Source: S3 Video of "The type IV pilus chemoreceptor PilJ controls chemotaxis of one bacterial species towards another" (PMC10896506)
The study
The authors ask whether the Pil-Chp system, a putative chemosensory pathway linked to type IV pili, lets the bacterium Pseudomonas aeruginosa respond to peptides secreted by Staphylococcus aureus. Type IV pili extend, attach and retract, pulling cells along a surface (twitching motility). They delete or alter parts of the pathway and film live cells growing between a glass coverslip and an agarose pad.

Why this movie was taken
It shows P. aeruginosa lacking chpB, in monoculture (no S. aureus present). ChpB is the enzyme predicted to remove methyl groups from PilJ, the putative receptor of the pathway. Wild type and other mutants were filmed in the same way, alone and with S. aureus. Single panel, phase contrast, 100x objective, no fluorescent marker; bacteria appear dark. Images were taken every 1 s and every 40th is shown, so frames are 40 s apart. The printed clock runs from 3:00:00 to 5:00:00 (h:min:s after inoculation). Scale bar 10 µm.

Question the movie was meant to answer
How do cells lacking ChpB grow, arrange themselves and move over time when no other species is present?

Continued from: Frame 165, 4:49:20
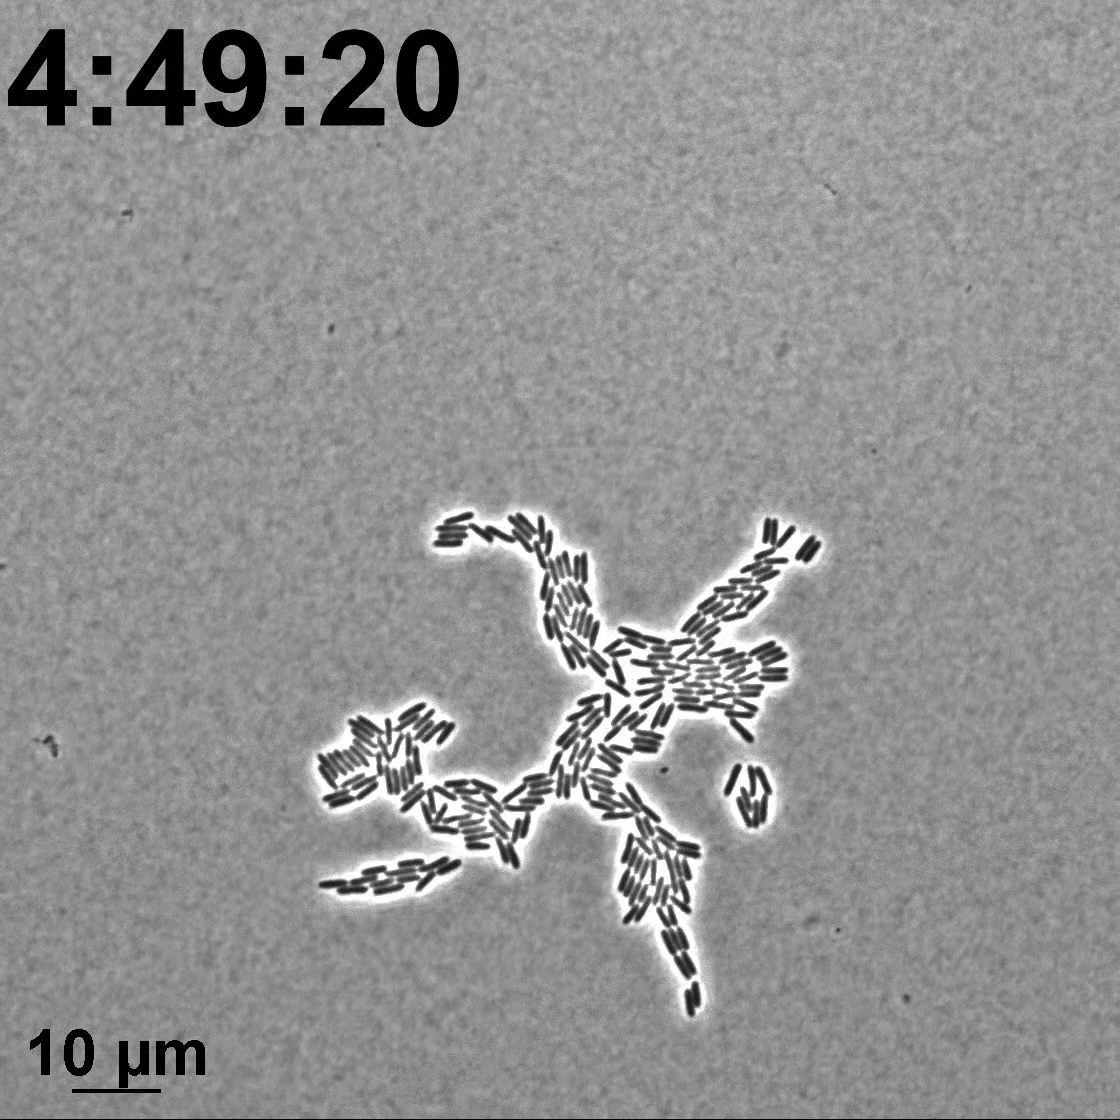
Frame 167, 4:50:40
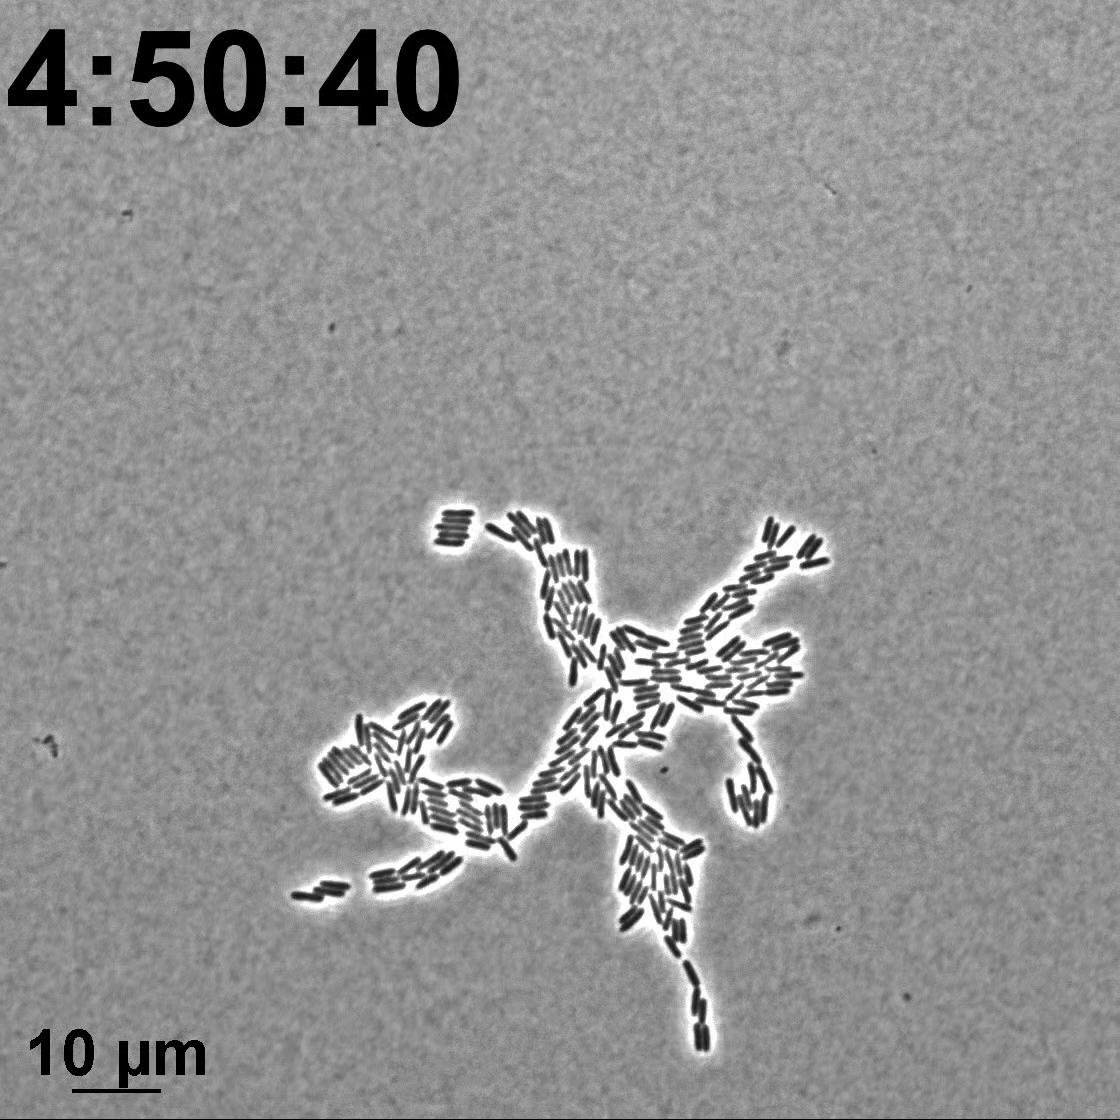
The *chpB* mutant cells now split even a group that is already free, so its members do not move as one unit. The front of the first arm's packet draws ahead from 4:49:20, joined by little more than one rod at 4:50:00. By 4:50:40 about three rods sit some 3 µm beyond the old front, with a 2-3 µm gap behind them, while the rear rods stay beside the arm. This fits the earlier idea that front pili outpull rear cells, which probably still grip the surface.

The forked branch's end pair barely moves at first, then lunges about 3-4 µm, leaving only an end-to-end chain behind it. The fourth arm's packet stays put, but the link to it parts by 4:50:40, leaving a compact side-by-side block under 2 µm from the nearest arm rod. The first arm's bridge thins to about one rod. The pair that had peeled from the upper packet stays apart, but gains a third rod lying crosswise against it.

Body cells, by contrast, reach the resting fifth-arm group as two rods in file. Without *S. aureus*, groups shrink, but cells still keep companions.

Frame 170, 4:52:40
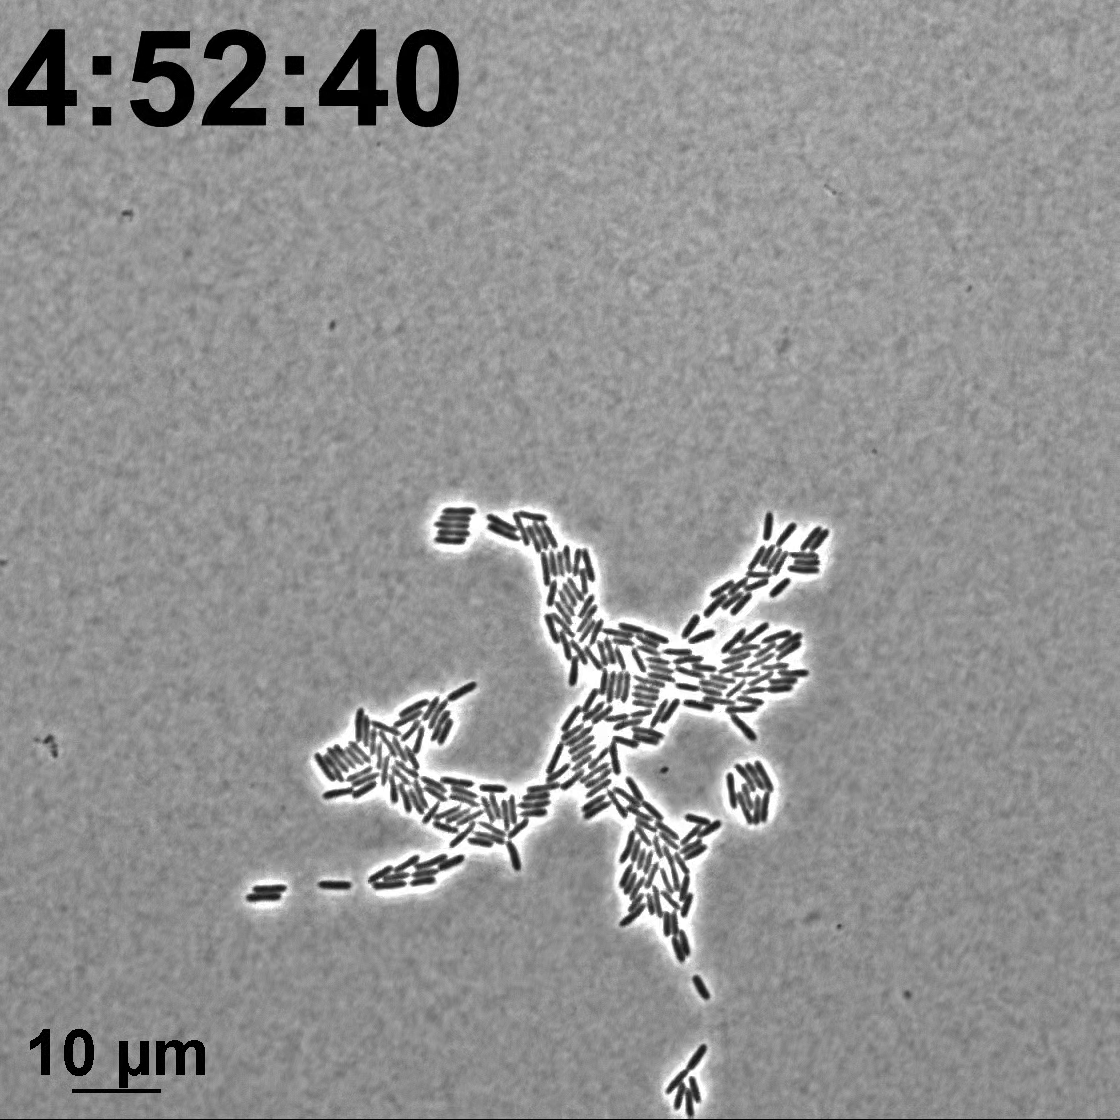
The *chpB* mutant cells now leave single rods on their own, mainly because companions pull away from them. The forked branch's end group advances about 5 µm by 4:51:20, moves at least another 2 µm to the edge of view by 4:52:00, and fans out. One rod stays behind and hardly moves for at least 80 s, with about 2 µm to the branch and 5-6 µm to the departed group. The first arm's front trio splits likewise: a pair moves ahead in two steps while the third rod sits alone from 4:52:00. Their pili probably pull at different times, and these gaps exclude neighbour pushing as the cause of the pair's advance.

The fifth-arm group is cut off by 4:51:20 and compacts in place; one linking rod stays at the body, while the other probably joined the group. Rods at the base of the arm that carries the upper packet also separate from the body and draw outward into side-by-side stacks, yet the first arm's bridge thickens and body rods close their gaps. Without *S. aureus*, brief solitude now occurs, but a lone rod is not yet a lone explorer.

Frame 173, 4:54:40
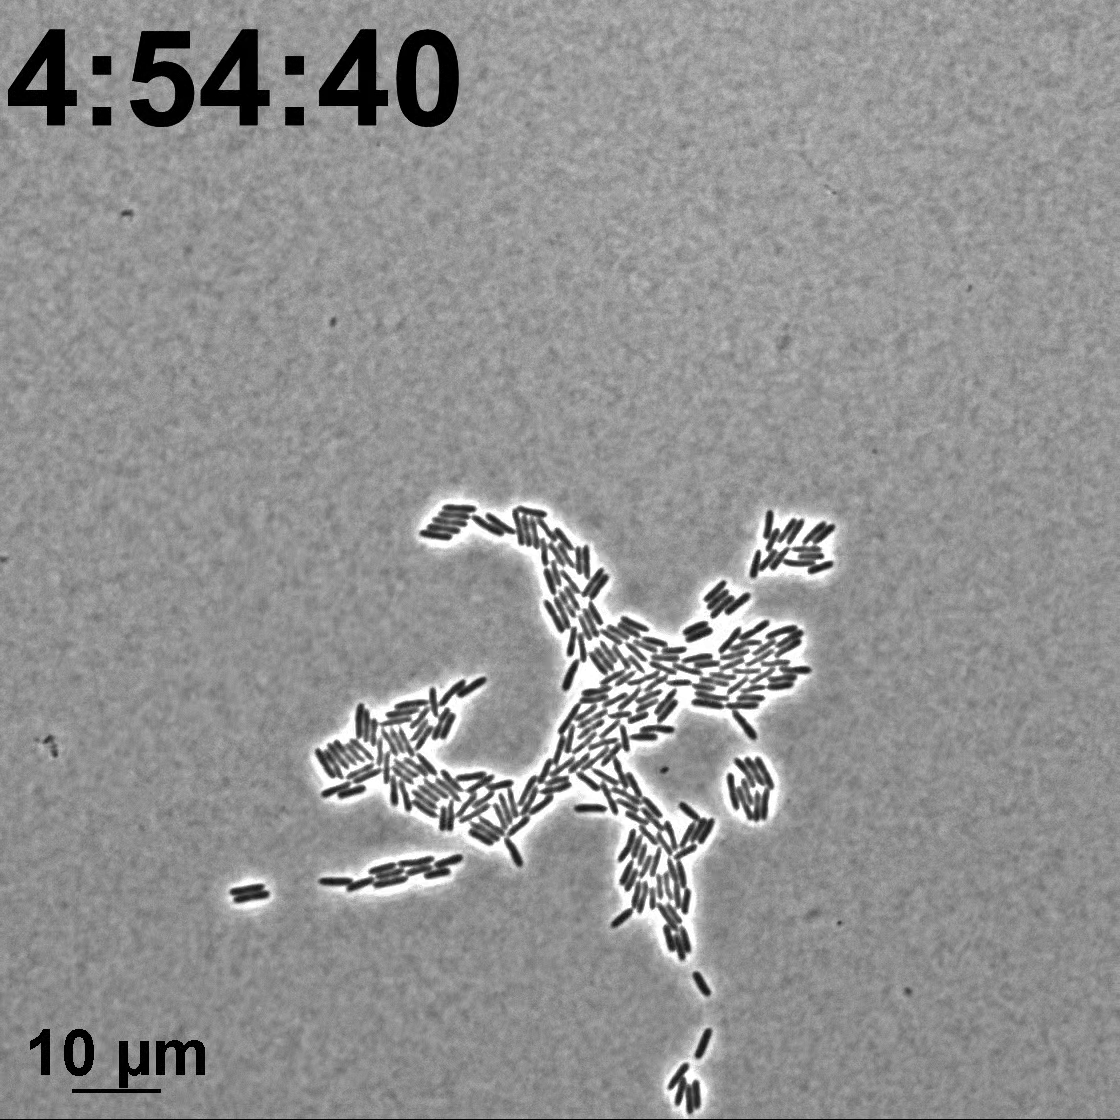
The *chpB* mutant cells now break the arm carrying the upper packet into three clusters, mainly because cells midway along it regroup rather than because the tip pulls ahead. Its rods form a nearly continuous string at 4:53:20, but by 4:54:40 the middle ones have drawn into side-by-side groups with gaps on both sides, while the outer group has hardly advanced. Twitching plus lateral adhesion probably produces this bunching. The fourth arm does the reverse: its rods extend to the resting end block and touch it by 4:54:00.

At the first arm's packet, the front pair moves about 2 µm by 4:53:20 and then stops. The rod it left never moves, yet packet rods slide up and touch it by 4:54:00, so its solitude ends through followers. The forked branch's lone rod, by contrast, stays put, alone for at least 200 s; one rod of the departed group backs about 1-2 µm toward it, still out of contact.

Body rods turn lengthwise into a dense strip feeding the first arm's bridge, which narrows by 4:53:20 and then refills. Without *S. aureus*, isolation still reflects cells that stay still.

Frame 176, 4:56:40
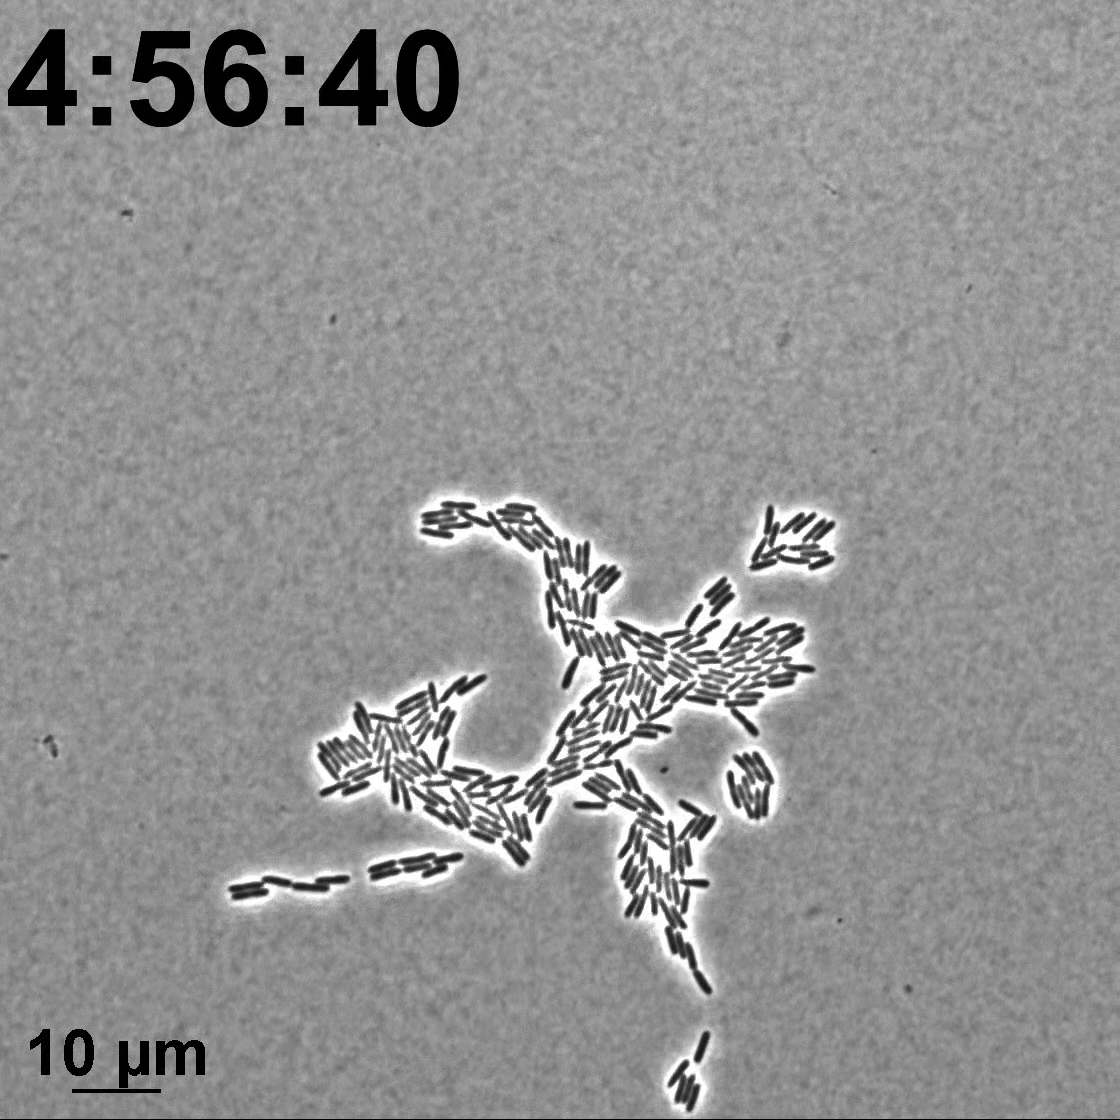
The *chpB* mutant cells now reconnect with both sets of cells left ahead of the colony, and in each case followers do the moving. At the forked branch, tip rods slide about 2-3 µm into file by 4:55:20 and reach the lone rod, which barely shifts, ending its isolation. At the first arm's packet, one rod, probably the one that had just touched the resting rod, slides past it and some 7 µm forward within 40 s, and at 4:55:20 lies alone about 2 µm short of the front pair. This is the longest step by a single cell so far. By 4:56:00 it has backed up about 2 µm to lie against the resting rod; by 4:56:40 another rod has joined and a short chain reaches the front pair, leaving about 2 µm to the packet behind. This forward-back-forward motion across open agarose fits pilus pulling with reversals, not growth. It is probably undirected, though pili gripping the waiting cells could help.

Along the upper packet's broken arm, the inner rods rejoin the body by 4:55:20, then rods extend to the small middle stack by 4:56:40; the outermost packet stays put. The fourth arm's stacked rods turn lengthwise and close up toward its end group. Without *S. aureus*, separation again proves largely temporary.

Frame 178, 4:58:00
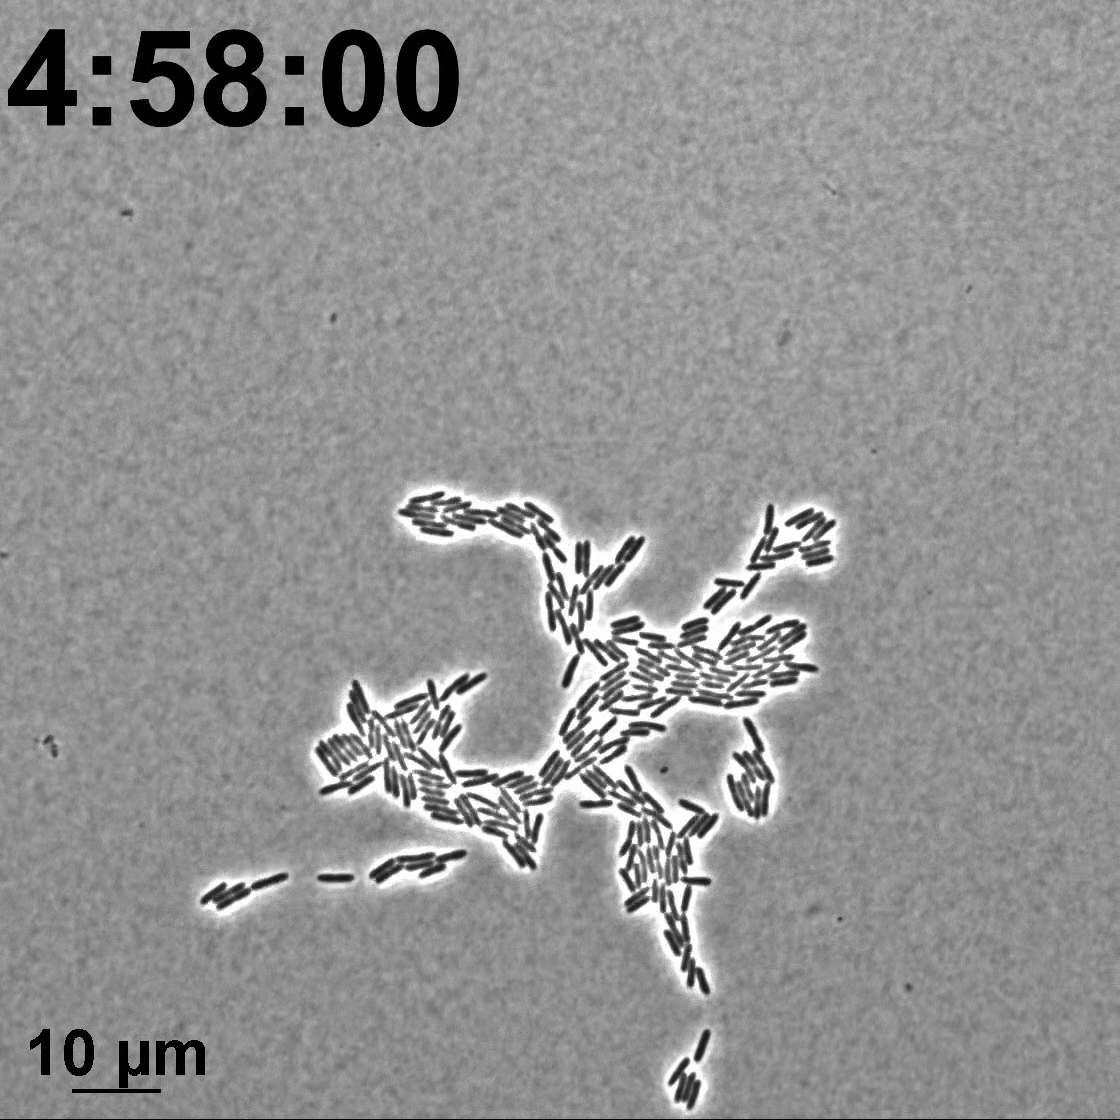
The *chpB* mutant cells now leave one rod alone again, and again because its companions go. The front group ahead of the first arm's packet slides about 3 µm forward by 4:57:20, while the last rod of its chain, the same one left behind minutes earlier, stays put, with about 2 µm to the packet behind. The group then advances under 1 µm and a trailing rod extends back toward the lone one. Neighbours could not push across these gaps, so pili probably pull the front cells.

Rods from the small stack span the gap to the outermost upper packet by 4:58:00, while that packet stays still. A body rod near the detached fifth-arm group waits until 4:57:20, then moves about 2 µm to its edge, leaving the body: joining one group means leaving another.

The fourth arm closes up before its tip advances about 2 µm, but its base loosens as a side pair swings outward. Crosswise body rods also turn lengthwise. Without *S. aureus*, cells still mostly exchange partners rather than disperse alone.

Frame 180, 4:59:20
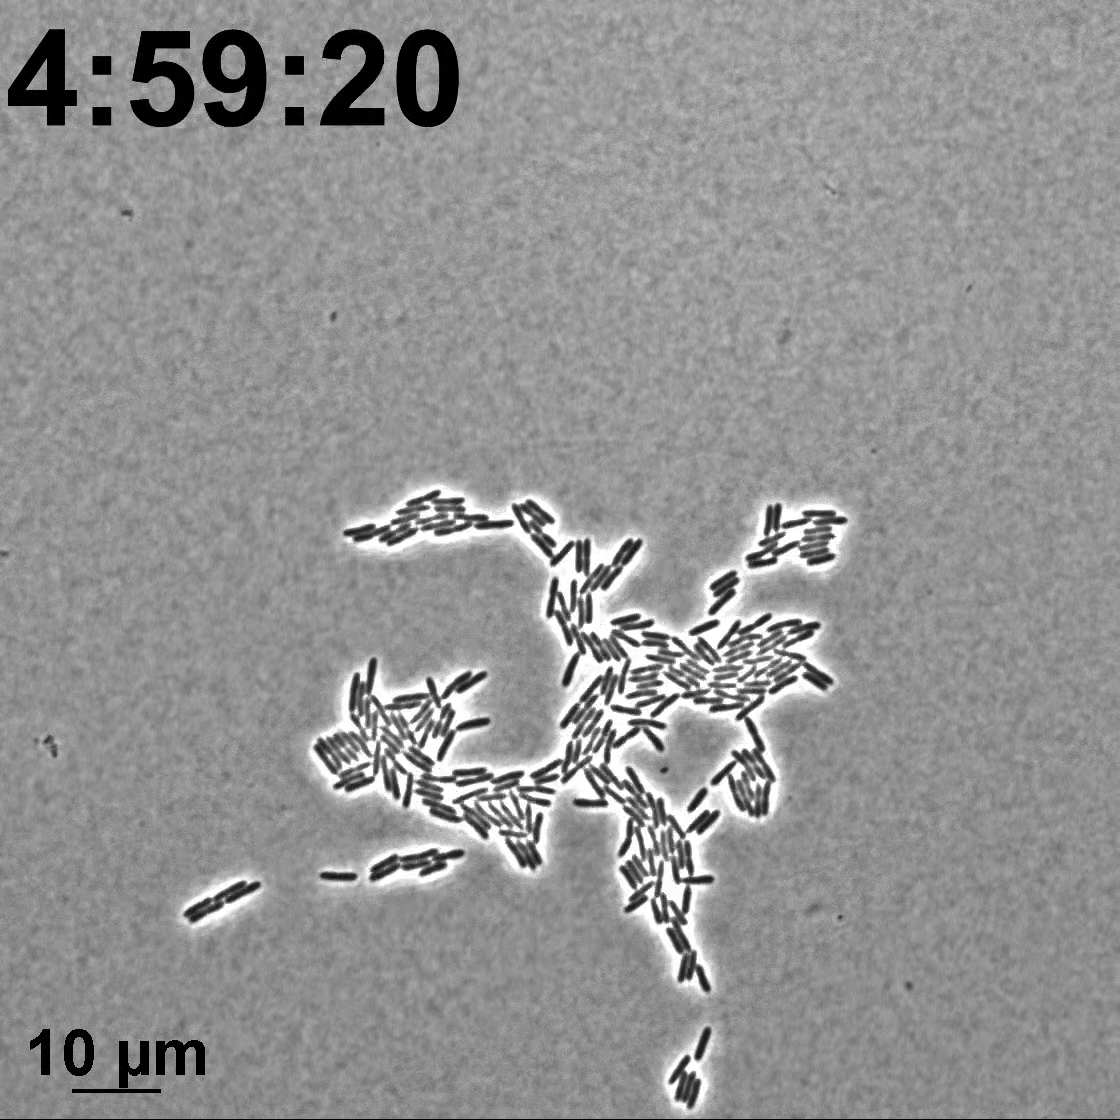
The *chpB* mutant cells lunge again from the curved fourth arm, and its end group barely hangs on. Its rods first bunch into a blunt block by 4:58:40, then slide past one another into a pointed raft whose tip gains about 5 µm in 40 s, leaving roughly one rod as the rear link. That speed again favours pilus pulling over growth.

The group ahead of the first arm's packet moves on about 2 µm by 4:58:40 and then tightens: its trailing rod catches up and draws alongside, leaving the lone rod about 7 µm behind, still motionless.

The link to the outermost upper packet breaks within 40 s. Meanwhile a body rod turns out to meet the fifth-arm group again, and rods from that group and from the forked branch's flank nearly meet end to end, which could reflect pili gripping each other's cells or chance. The forked branch's detached group stays put. Without *S. aureus*, links still turn over faster than cells disperse.

